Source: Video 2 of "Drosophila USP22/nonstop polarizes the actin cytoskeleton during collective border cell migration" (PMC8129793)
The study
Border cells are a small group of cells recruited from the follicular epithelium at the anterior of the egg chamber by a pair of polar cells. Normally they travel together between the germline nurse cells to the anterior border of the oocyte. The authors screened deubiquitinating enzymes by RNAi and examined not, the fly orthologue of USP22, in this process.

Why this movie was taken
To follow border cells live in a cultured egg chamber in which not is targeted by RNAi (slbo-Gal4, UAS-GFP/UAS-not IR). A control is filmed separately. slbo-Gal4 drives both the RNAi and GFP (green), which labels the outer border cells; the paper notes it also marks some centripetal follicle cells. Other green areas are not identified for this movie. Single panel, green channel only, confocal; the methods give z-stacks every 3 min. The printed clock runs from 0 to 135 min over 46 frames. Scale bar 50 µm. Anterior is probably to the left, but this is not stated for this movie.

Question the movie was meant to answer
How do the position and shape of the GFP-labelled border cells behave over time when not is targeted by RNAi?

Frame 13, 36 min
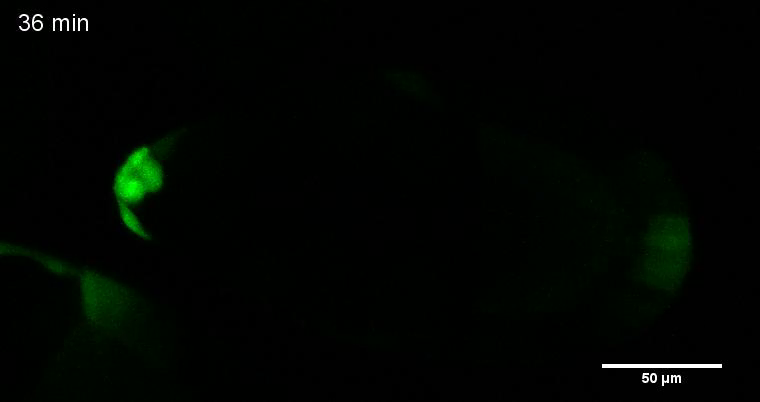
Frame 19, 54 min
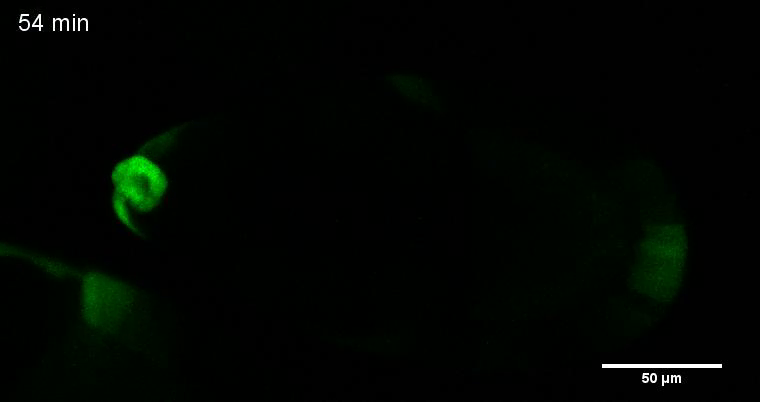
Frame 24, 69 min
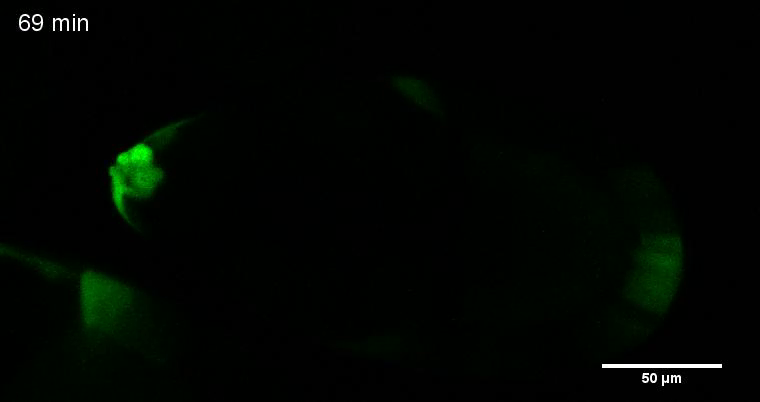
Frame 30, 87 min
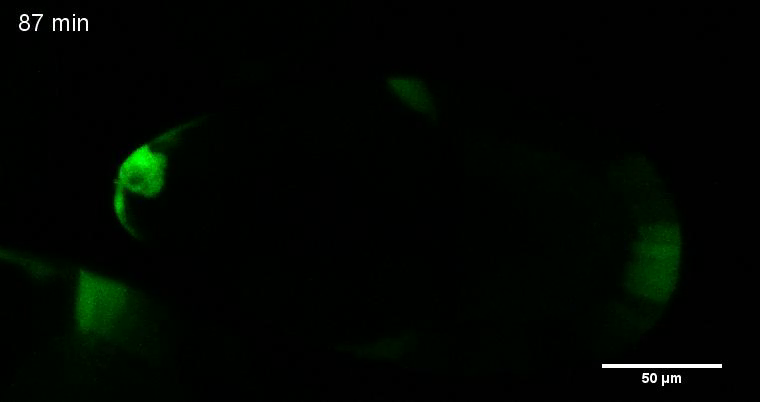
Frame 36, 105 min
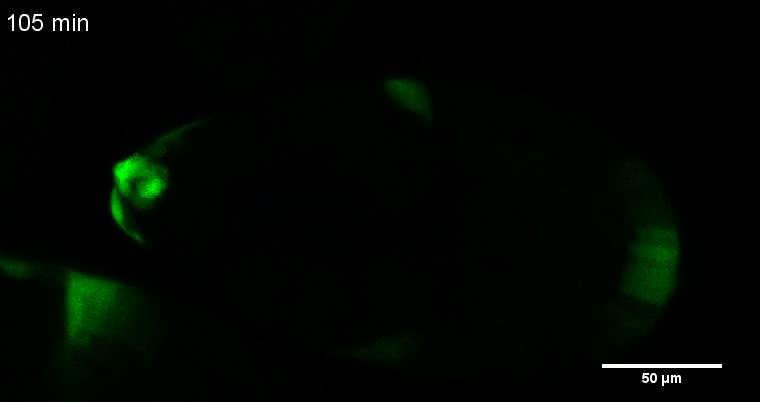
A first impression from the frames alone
A cell front in the neighbouring chamber probably advances inward while the border cells next door stay put. Seen: the adjacent chamber's GFP starts as a diffuse slope. From about 21-36 min it forms a wedge with a sharp, straight edge facing a dark compartment. The edge is roughly 20 µm deep at 36 min. It reaches or passes the crop limit, about 30 µm or more, by 105-135 min, and the wedge brightens. The notes record only the brightening. Established: slbo-Gal4 also marks some centripetal follicle cells, which move inward between nurse cells and oocyte at stage 10B. Inference: the wedge could be centripetal cells ingressing while carrying the same RNAi, with the thin line leading to it being squamous epithelium over the nurse cells. If so, one field contains an internal comparison in which not RNAi spares epithelial ingression but not border cell detachment. Rising GFP or a focus shift could also make an existing edge look longer.

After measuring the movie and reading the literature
Neighbouring chamber's green cell edge lengthens modestly inward
In one egg chamber beside the filmed one, the front rim of a green-labelled cell layer deepens by about 5-9 µm in 100 minutes while the layer 12-18 µm behind it hardly changes, which looks like the ordinary start of a later inward cell movement; the rest of its apparent growth is the green signal getting brighter.

What cannot be tested comes first: this film has one colour, one cropped neighbour, no membrane or DNA marker and no measure of Not, so neither the identity of the cells nor the effect of the RNAi in them can be established. All that follows rests on 1 edge in 1 chamber.

The first reader saw a front advancing to the crop limit. That is overstated. The sharp edge stops about 28 µm short; a dim edge of about 22 µm is already there at frame 1 and apparently shortens across a sample jump at frames 5-7; whole-wedge height is almost flat afterwards; and much of the visual growth is a 2.5-fold brightening.

A smaller real change remains. Normalised to its own contrast, the edge lengthens from 17.7 to 23.5 µm (50% level) or 20.6 to 29.9 µm (30%) between 36 and 135 min. The measure ignores mild brightness and blur changes and recovers an injected stretch. Most tellingly, depth rises by 6-7 µm just behind the edge but changes by only -1.3 to +1.8 µm at 12-18 µm behind it, where GFP brightens as much or more. That argues against uniform thickening and against brightness alone. Against this, the chamber rotates over the same period (raw rho -0.82, detrended -0.04), and a dim patch in the main chamber does grow in normalised extent as it brightens, so tilt or late GFP filling of the rim remains possible.

The likeliest biology is the onset of centripetal migration: the anterior-most columnar cells at the nurse cell-oocyte corner elongate beyond their posterior neighbours, published as a 10±1 µm step in a 4.7 h process (PMC10112906). The source labels such slbo-GFP cells centripetal.

The proposed internal comparison is not supported by this film: stalled border cells and wedge lie in different chambers of probably different age. The source's Fig. 1B pictures the contrast better, within one not-RNAi chamber, without comment. That centripetal cells can migrate without correctly placed border cells is known: 11 of 34 samples, and earlier laser ablation.

None of four other movies shows such a wedge; control V1 repeats only the brightening. What is left as new is one live example in a chamber presumed to carry not RNAi. Scoring centripetal length and Not protein in staged slbo>not RNAi and control chambers would settle it, since the inward tongue in Fig. 1B looks shorter than in 1A.

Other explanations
1) Roll, tilt or z drift changes the section through a fixed-height epithelium, about 20%. For: jump at frames 5-7, tilt change of about 11° over frames 13-46 with raw rho -0.82 to edge length, frame 1 already about 22 µm. Against: edge width constant after frame 7, detrended rho -0.04, and the layer 12-18 µm behind does not deepen; an oblique tilt affecting only the rim is not excluded. 2) GFP brightening alone, about 10%. For: 2.5x contrast rise, fixed-threshold inflation, bottom patch growth. Against: scaling test, and posterior positions brighten 2.7-3.2x with little or no lengthening; late GFP filling of apical ends of front cells is not excluded. 3) Uniform columnar thickening or chamber growth, about 5%: against it, the absence of comparable deepening behind the front.

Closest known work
Nearest opened: PMC10112906 (2023 live timeline of centripetal migration). Same: first step is apical lengthening of the anterior-most columnar cells by 10±1 µm beyond their neighbours, within a 4.7 h process; in 11 of 34 samples with germ-cell E-cadherin RNAi border cells stayed among nurse cells while centripetal cells migrated normally, and earlier laser ablation agrees. Differs: no Not/USP22, membrane-marked cells. PMC8129793 (opened; source): Fig. 1B shows the same genotype fixed, with centripetal GFP cells at the corner and arrested border cells, uncommented. PMC9519887 (abstract opening only, not opened): border cell delamination mutants. A nonstop/USP22 follicle-cell search gave no centripetal study beyond the source. Left as new: one live example of a GFP-positive rim lengthening in a chamber presumed to carry not RNAi.

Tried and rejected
Fixed grey thresholds: confounded by brightening. Whole-wedge half-maximum height: nearly flat (24.6 to 26.7 µm); it mixes the edge with the sloping contour, so the traced edge was preferred, but it counts against a large advance. First edge trace was clipped at y=246 in frames 1-6 and redone. Pure brightness or mild blur as sole cause: not favoured. Uniform thickening: not favoured by the differential test. 'Posterior' box in a check caught the scale bar and was discarded; offsets of 22-26 µm in a check were unreliable and discarded. Frame-by-frame link to rotation: absent after detrending, but the shared trend cannot be separated.

